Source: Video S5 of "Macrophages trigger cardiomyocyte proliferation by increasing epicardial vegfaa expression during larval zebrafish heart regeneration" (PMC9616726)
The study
The authors use a laser to injure the tip (apex) of the ventricle in anaesthetised zebrafish larvae 3 days after fertilisation, follow the heart for up to 48 h, and test what macrophages do after the injury.

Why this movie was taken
It belongs to the part of the study on dead heart muscle cells and debris after injury. The larva is Tg(myl7:GFP;mpeg1:mCherry): heart muscle (myocardium) is green and macrophages are magenta. The laser lesion is an area without GFP; small separate green pieces are labelled as myocardial debris. The beating heart was filmed live by light-sheet microscopy synchronised to the heartbeat, and the stacks are shown as 3D surface renderings, with macrophages partly transparent. Single panel; the view is much closer by the end than at the start. Labels mark the ventricle, lesion and debris. Scale bar 50 µm in the opening view. No clock is visible in the frames supplied; the methods give scans every 3-5 min in general.

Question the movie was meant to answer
How do macrophages behave around the lesion and the myocardial debris, and what happens to the debris over time?

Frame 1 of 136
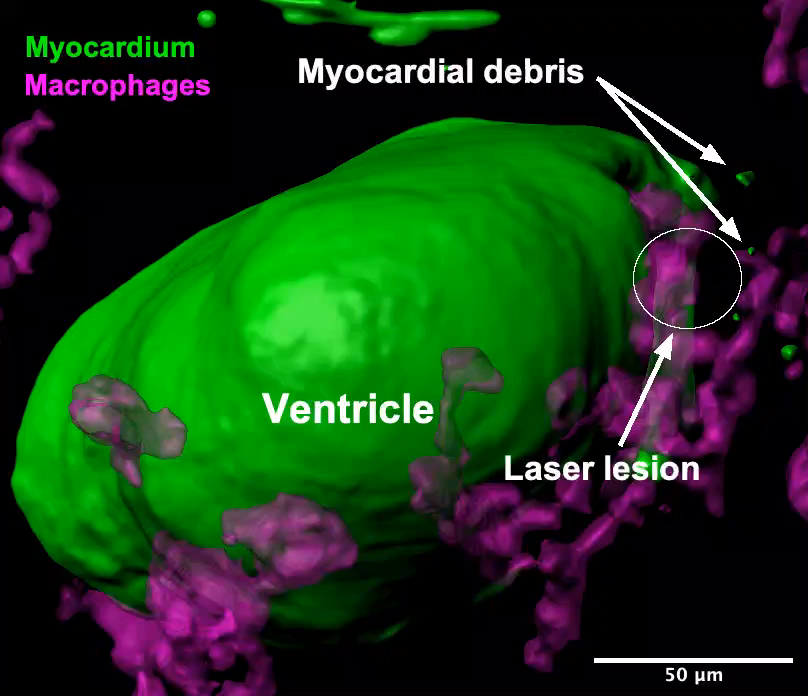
The system is the ventricle of a 3-day-old zebrafish larva, a thin muscular pump whose cardiomyocytes switch on myl7 and so carry GFP. Contraction is hidden because the scans are locked to the heartbeat. Macrophages, marked by mpeg1:mCherry, are motile phagocytes. In other injured tissues, dying cells release damage signals that attract them, and exposed lipids such as phosphatidylserine mark corpses for engulfment and digestion in acidifying phagosomes. The laser has killed muscle at the apex, and the experiment asks whether macrophages arriving there take up the remains.

The response is already under way. The apical wall lacks GFP at the lesion, and macrophages crowd into and around this gap, many elongated or branched as migrating or probing cells often are. Others lie along the ventricle's surface and near its far end, so some may be residents or cells in transit; one frame cannot tell. Beyond the apex lie GFP-positive fragments only a few micrometres across, far smaller than a cardiomyocyte and so probably pieces of ruptured cells. Their GFP persists, suggesting that they have not yet been degraded. Some lie close to macrophages, but none can be called engulfed from this view. Lost GFP alone could mean bleaching or leakage, but the shed fragments favour real muscle destruction.

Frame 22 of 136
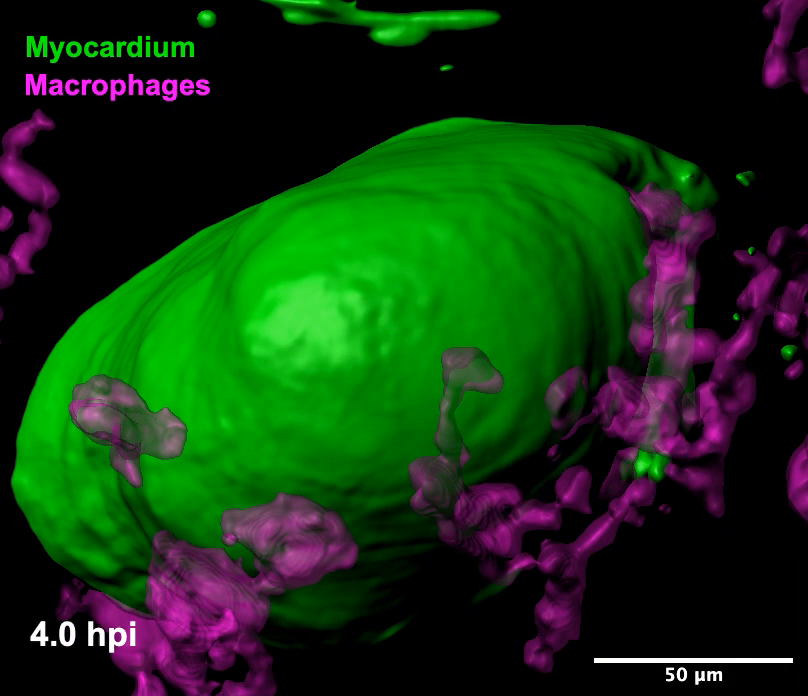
The heart and its macrophages show no visible change here. The same cells hold the same shapes and positions, and the GFP-positive fragments beyond the apex remain, so this is probably one scan held on screen and says nothing about how motile the macrophages are.

The clock now dates this state to 4.0 h post-injury. Macrophages have therefore gathered at the dead apex within about four hours, if most were not there already. That would fit rapid recruitment by damage signals, as in other zebrafish wounds. They line the lesion's edge, and a thin strip of GFP-positive material shows through them, either surviving wall or remains still attached to it. A brighter GFP-positive clump sits among macrophages at one end of the gap, within reach of their processes. Contact alone does not show uptake; the test will be whether such pieces move with a macrophage, shrink or lose GFP.

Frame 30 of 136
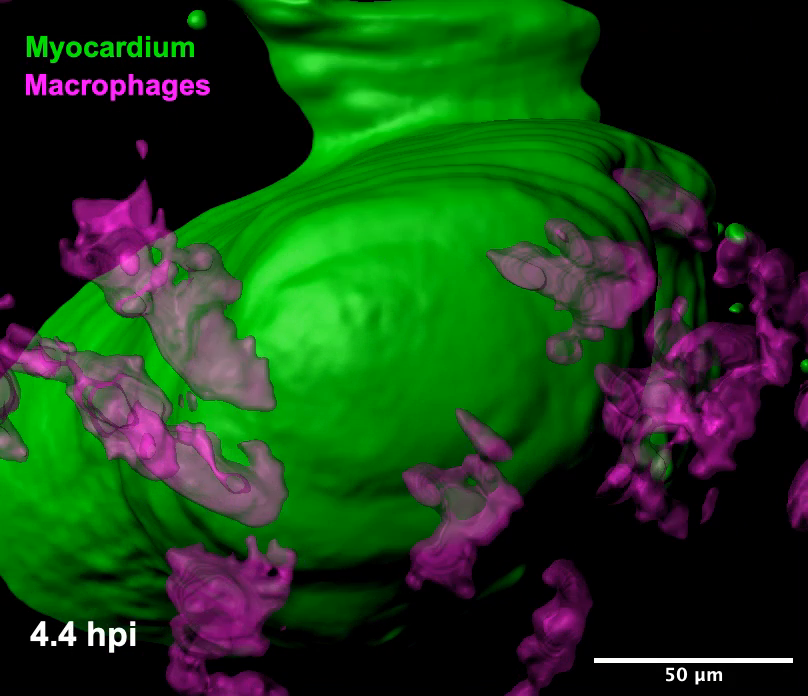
Macrophages are actively patrolling the injured ventricle, and they change shape and position between successive scans, confirming the motility that the held opening could not show. One appears at the ventricle's upper margin at about 4.2 h, crawls down over the muscle, then turns toward the apex and is close to the lesion by 4.4 h. It covers tens of micrometres in roughly 15 minutes, probably by actin-driven protrusion along a gradient of wound signals. Others spread over the far part of the ventricle without heading for the lesion, so recruitment is not uniform.

Beyond the apex, a macrophage reaches the free debris. A rounded cell settles against the outermost fragment at 4.2-4.3 h, briefly shows partly in front of it, and by 4.4 h the fragment lies about 12 µm nearer the other pieces. The macrophage is probably pushing or holding it, though fluid could move both. At the lesion, the GFP-positive clump was exposed at 4.0 h; macrophages now overlie it and it shows only dimly through them. This fits the start of engulfment, but a cell lying in front would look the same. The GFP-positive neck that joins the ventricle's upper margin to neighbouring myocardium, perhaps the atrium, comes and goes between scans, so it is not new muscle.

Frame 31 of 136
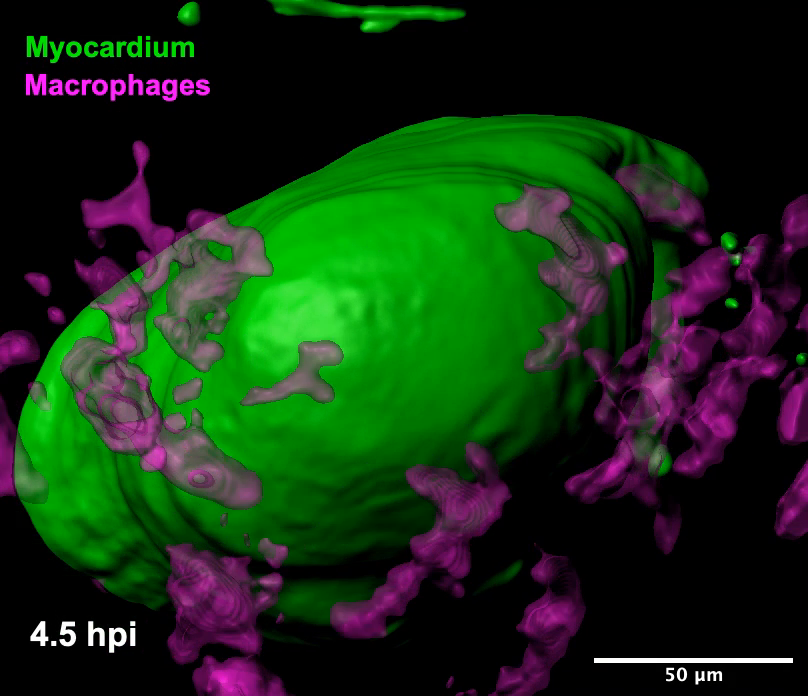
Macrophages keep remodelling their shape within a few minutes, but the injured muscle and its debris barely change, so searching is much faster than clearance. The macrophage that approached the lesion by 4.4 h has not entered it. It has swapped a compact body with stubby processes for a long shape lying along the muscle beside the injured border, perhaps probing or crawling along the surface. Another at the ventricle's lower margin extends a long process away from the apex, and a small branched macrophage now lies over mid-ventricle, either a newly arrived cell or part of the neighbouring elongated one. Movement is therefore not simply directed toward the wound.

At the lesion, macrophages form a more open, branched cluster. The GFP-positive clump is partly exposed again, which weakens the idea that it was being engulfed: the cells probably only overlay or touched it. The small fragments beyond the apex also persist beside macrophages, with no clear uptake yet.

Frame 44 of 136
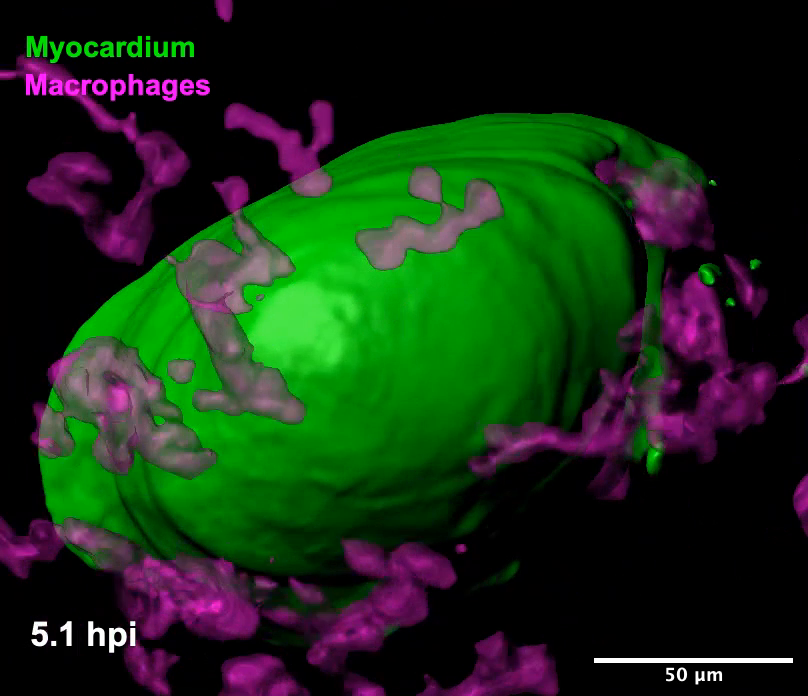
Macrophages visit the injury and leave again, so the population there turns over rather than simply building up. The macrophage that had lain beside the injured border by 4.5 h withdraws to the ventricle's upper margin by 4.7 h, then leaves the muscle surface. Another wanders over mid-ventricle, alternating between branched, compact and elongated shapes without nearing the lesion. By contrast, one cell at the lesion's upper edge stays and becomes rounder, perhaps held by local adhesion or work on debris.

From 4.8 h, a lesion-associated macrophage keeps a long process along the muscle's lower border. Among the free debris, two pieces that have drawn close come together at about 4.7 h as one larger fragment 5-6 µm across, while macrophages come and go beside them. Handling by these cells could have pushed the pieces together, but pericardial fluid movement or a change of angle could do the same. The GFP-positive clump is covered around 4.9-5.0 h but visible again before 5.1 h. Repeated contact without clear loss suggests sampling or failed uptake, though a cell merely passing in front would look similar.

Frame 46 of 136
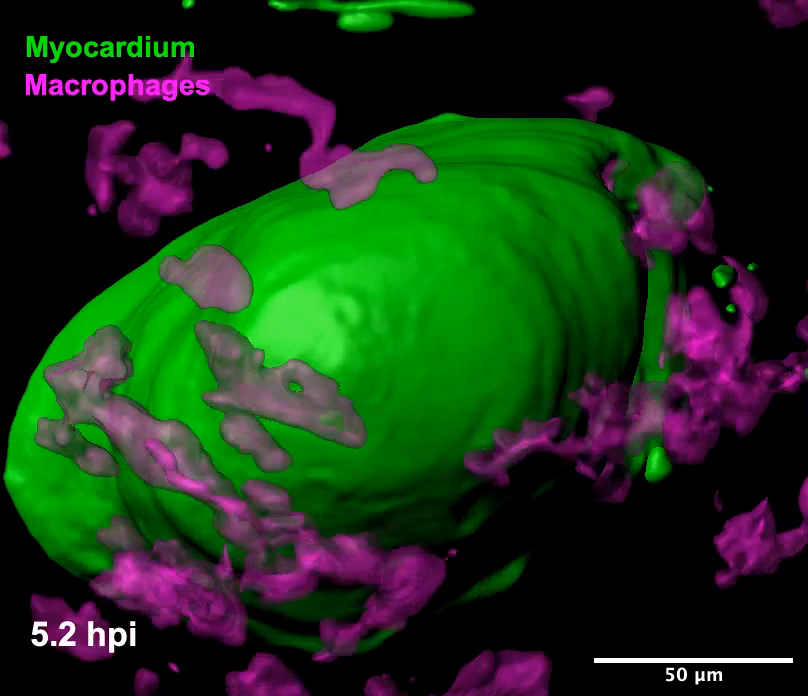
Two kinds of macrophage behaviour now separate: those at the lesion hold their ground, while those over the far ventricle change places almost from scan to scan. A large elongated cell there at 5.1 h is gone in the next scan, and two cells occupy nearby muscle in the one after. Leaving that fast would be demanding for crawling, so it may be loosely attached and shifted by pericardial fluid, or dim enough to drop out of the rendering. My earlier tracking of single wandering cells is therefore less certain. A neighbour does lengthen steadily toward the ventricle's lower margin, as expected of active spreading or crawling.

Beyond the apex, macrophages thin briefly and then crowd together again, and one extends beside the small GFP-positive fragments. The fragments and the clump at the lesion edge persist with no clear loss, so close contact still does not amount to visible clearance.

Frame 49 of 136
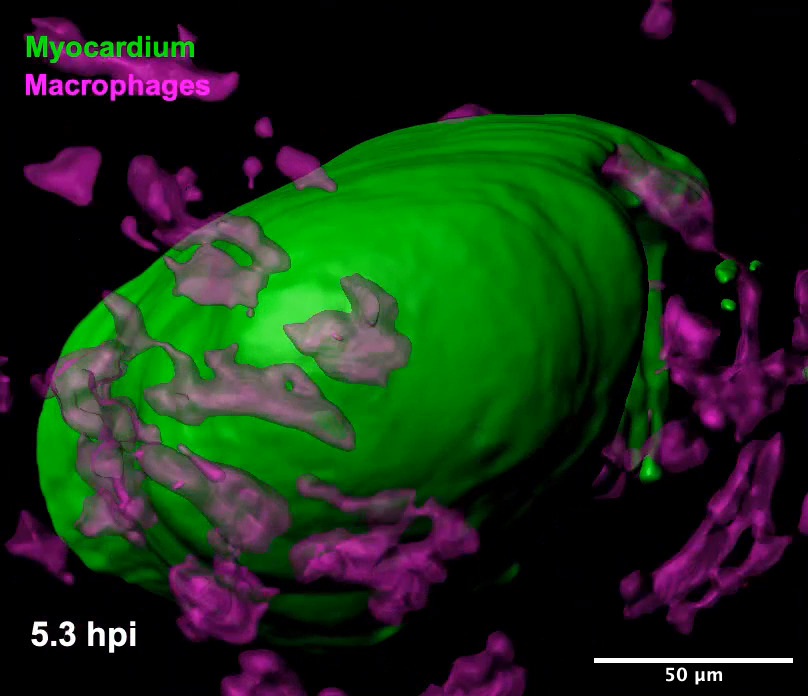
Macrophages keep moving on and off the injured heart, and the lesion group now loosens, so my claim that lesion-associated cells hold their ground was too strong. The chain along the muscle's lower border and over the GFP-positive clump persists until the last scan, then is largely gone, through retraction, departure or signal dropping below the rendering threshold. The cell at the lesion's upper edge stretches from a rounded form into a strap along the border. Beyond the apex, a compact macrophage spreads into a long, open meshwork, though several cells may contribute.

Away from the wound, one macrophage can be followed from the upper margin to mid-ventricle, about 40 µm, lengthening and then gathering into a compact, branched form. These successive shapes favour active crawling over passive drift.

With its cover gone, the clump appears joined to thin GFP-positive strands at the lesion. It may be a tethered remnant of wall, which could make it hard to engulf whole. The three small fragments also persist.

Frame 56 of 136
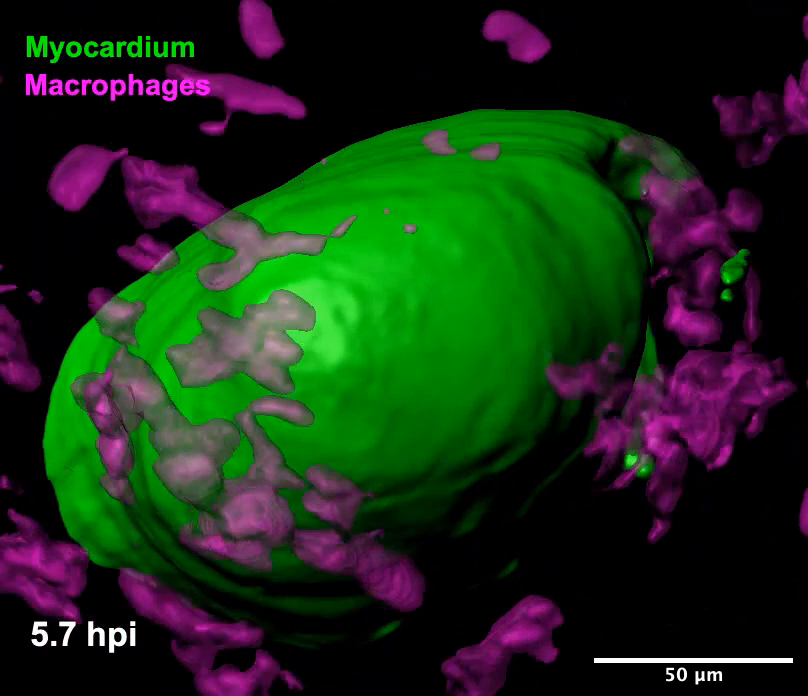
A patrolling macrophage now reaches the wound, so cells on intact muscle can supply the lesion group. The branched cell at mid-ventricle at 5.3 h crosses roughly 60 µm by 5.6 h, about 3 µm/min, repeatedly changing shape and then stretching to the injured border. By 5.7 h it is no longer distinct on the muscle and has probably joined the cells there. Its steady course suggests attraction by wound signals, though neighbours on the far ventricle keep remodelling without following.

The lesion group's loosening was brief: from 5.4 h macrophages crowd around the strands and the clump again, while the long meshwork beyond the apex disappears by 5.5 h. The clump shows two lobes, as it had at 4.0 h, and these look like two separate pieces once macrophages cover the part between them, so there is no sign that it is being pulled apart. The free fragments draw together beside newly adjacent macrophages, perhaps through handling or fluid movement. GFP persists at both sites, without clear evidence of digestion.

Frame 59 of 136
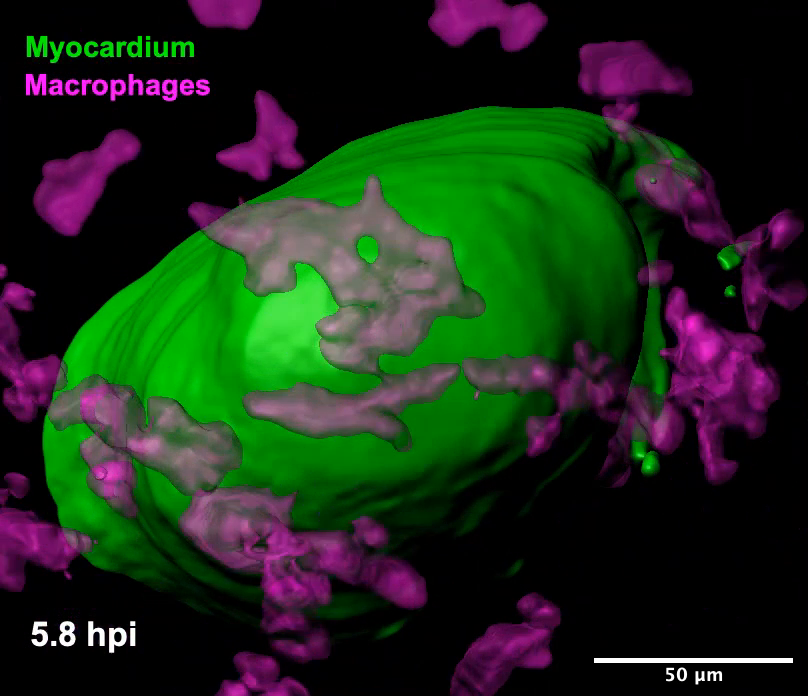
Macrophages from the far ventricle now move toward the wound too, so the earlier arrival was not an exception. Over about 10 minutes the branched mid-ventricle cell advances roughly 40 µm apexward. A cell at the upper margin follows, spreading a broad front over the muscle while its rear thins to a long tail and then withdraws. Front extension followed by rear retraction is the signature of active crawling, not fluid drift. The two cells then overlap so closely that the rendering no longer separates them. Below them, an elongated cell almost meets a process reaching back from the lesion border. Shared wound signals, perhaps relayed between macrophages, could align them, but cells farther toward the base stay behind.

At the lesion, the macrophage cover thins, and both GFP-positive pieces of the former clump persist. The larger free fragment becomes more compact with macrophages against it, possibly through nibbling, though rotation or regrouping of the pieces would look the same.

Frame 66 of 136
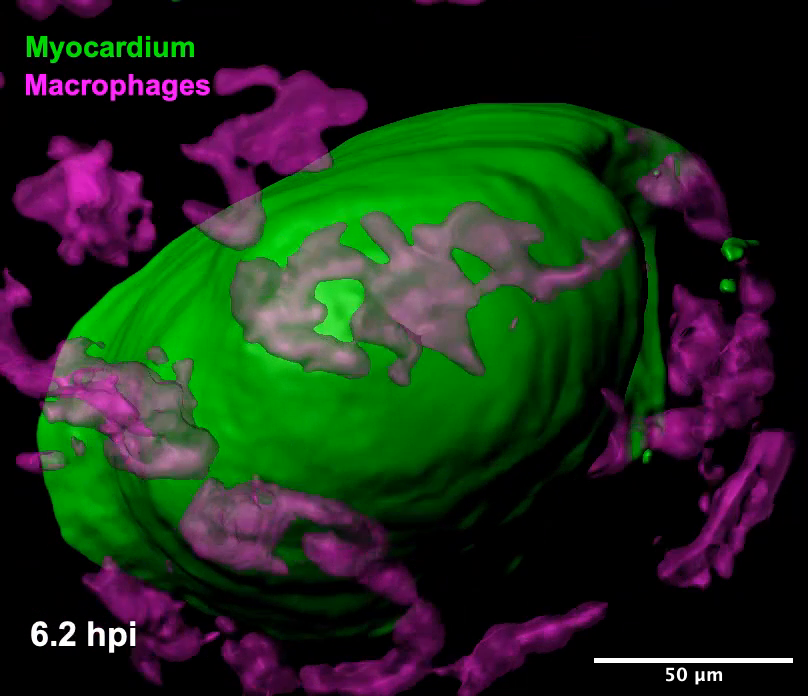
Macrophages on intact muscle stall and spread rather than keep streaming to the wound. The mass at mid-ventricle separates by 5.9 h. Its rear part stays until 6.2 h, repeatedly remodelling and briefly touching a cell at the upper margin, while its front part sends branches that reach the injured border at about 6.0 h. By 6.1 h this front part has resolved into separate cells, and the one nearest the border points a long process at the lesion before all overlap again at 6.2 h. Probably the wound cue is weak or competes with local adhesion, so cells probe before committing. The elongated cell below links with the process from the lesion border at 5.9-6.0 h, but by 6.2 h that process has been drawn back from the border, so contact does not ensure arrival.

Beyond the apex, a strap-shaped macrophage appears by 6.1 h and remains outside the lesion cluster. The free fragments persist beside macrophages. The clump is seen joined to its strand from 6.0 h. At 6.2 h, as a macrophage settles over the strand just above, the clump's free lobe falls from about 4 to under 3 µm across. A bite is possible, but the cell may only hide part of it.

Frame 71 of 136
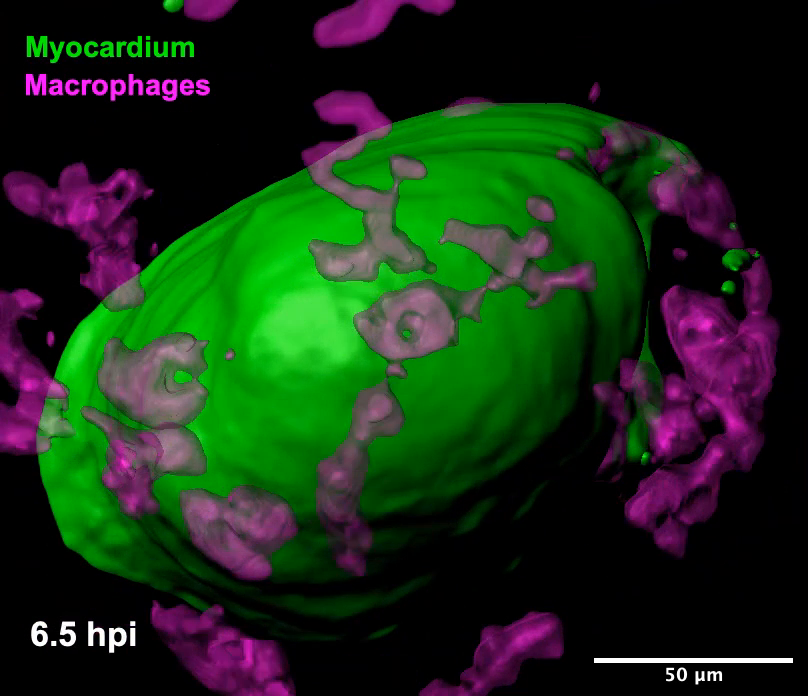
Macrophages on the ventricle disperse rather than commit to the wound, while the lesion group gains a cell from outside the heart. The mass at mid-ventricle resolves within one scan into several cells. The cell near the border holds its contact until about 6.4 h, then draws back. Its most basal neighbour remodels and stretches toward the upper margin by 6.5 h, while a compact, ring-shaped cell barely moves. The ring's opening could be a vacuole or a gap between ruffles; no GFP-positive cargo is distinguishable inside.

Beyond the apex, the strap-shaped macrophage shortens, branches and by 6.5 h abuts the lesion cluster, showing that recruitment need not cross the muscle. The free fragments persist beside macrophages. At the lesion, the bright lobe at the end of the GFP-positive remnant stays reduced, to a speck about 2 µm across beside a macrophage, although it measured 4-6 µm for the first two hours. The ventricle's GFP surface has not shrunk with it, so general dimming is unlikely. A macrophage may be removing it bit by bit, but no GFP is seen inside one and part of it could still be covered.

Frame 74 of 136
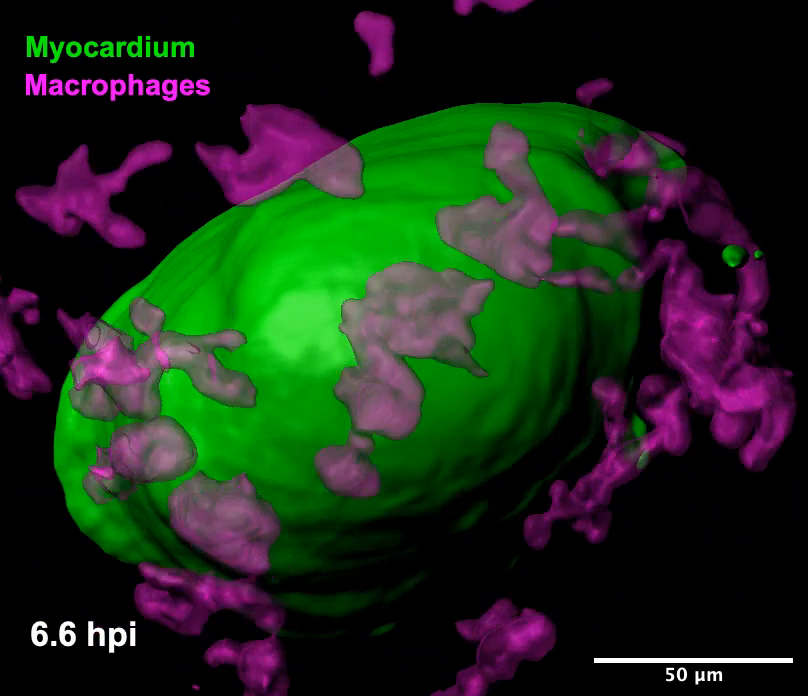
Macrophages move in opposing directions, one regaining the wound while others leave or gather on intact muscle. The cell near the injured border, which had drawn back by about 6.4 h, sends a process over the border and then, by 6.6 h, broadens behind two processes that reach or overlap the lesion group. Its neighbour retracts to the upper margin and spreads largely off the muscle. The ring's opening shifts and closes within minutes while the cell becomes a ruffled sheet, favouring a gap between ruffles over a stable vacuole. At the base, a cell joins the C-shaped macrophage and forked processes then extend apexward, suggesting local exploration.

Among the free debris, the larger fragment rounds up and the second piece beneath it is no longer visible in the latest scan. Uptake is possible, but merging, rotation or falling below the rendering threshold would look the same. Macrophages again partly cover the lesion's GFP-positive remnant, so its clearance remains unproven.

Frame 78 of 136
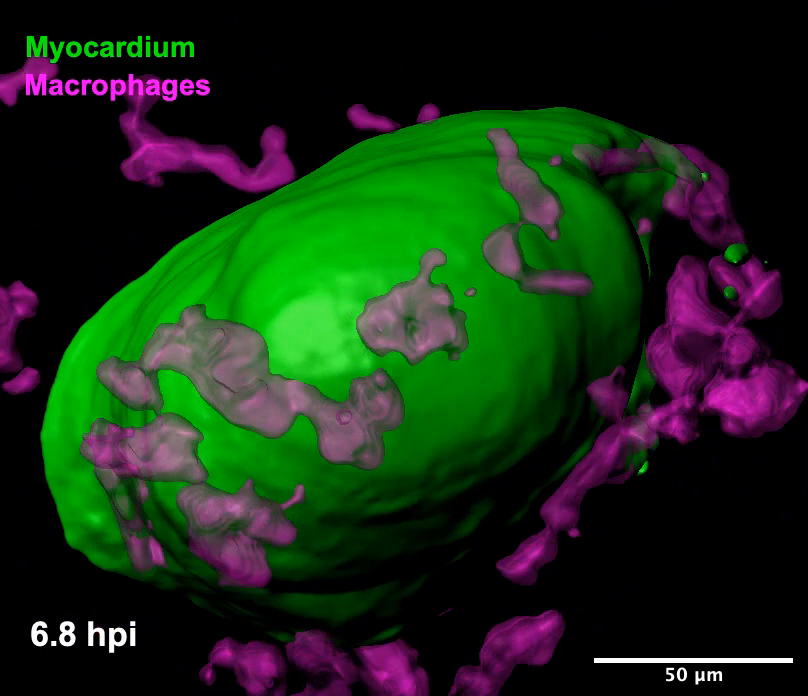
A macrophage near the base commits to crawling apexward. Its two forked processes fill in within minutes to form one broad sheet, probably by branched-actin assembly between them. The sheet then advances and its rear separates from the C-shaped neighbour, until by 6.8 h its front meets a mid-ventricle cell. The fork was therefore a step toward directed movement, not just local exploration.

The macrophage I described as regaining the wound does not keep its hold. It thins into a slender, forked cell, and by 6.8 h its process ends short of the injured border. At the upper margin, another cell leaves the muscle, briefly joining a neighbour in a long strand.

The free debris argues against uptake: a second fragment lies below the larger one again at 6.7 and 6.8 h, so its earlier disappearance was probably concealment or rendering loss. The lesion's GFP-positive remnant differs. Its bright tip is uncovered again from 6.7 h but is now only a sliver 2-3 µm across, beneath macrophages strung along the lower border. Cover alone no longer explains its small size, so some of this debris has probably been removed or has lost GFP.

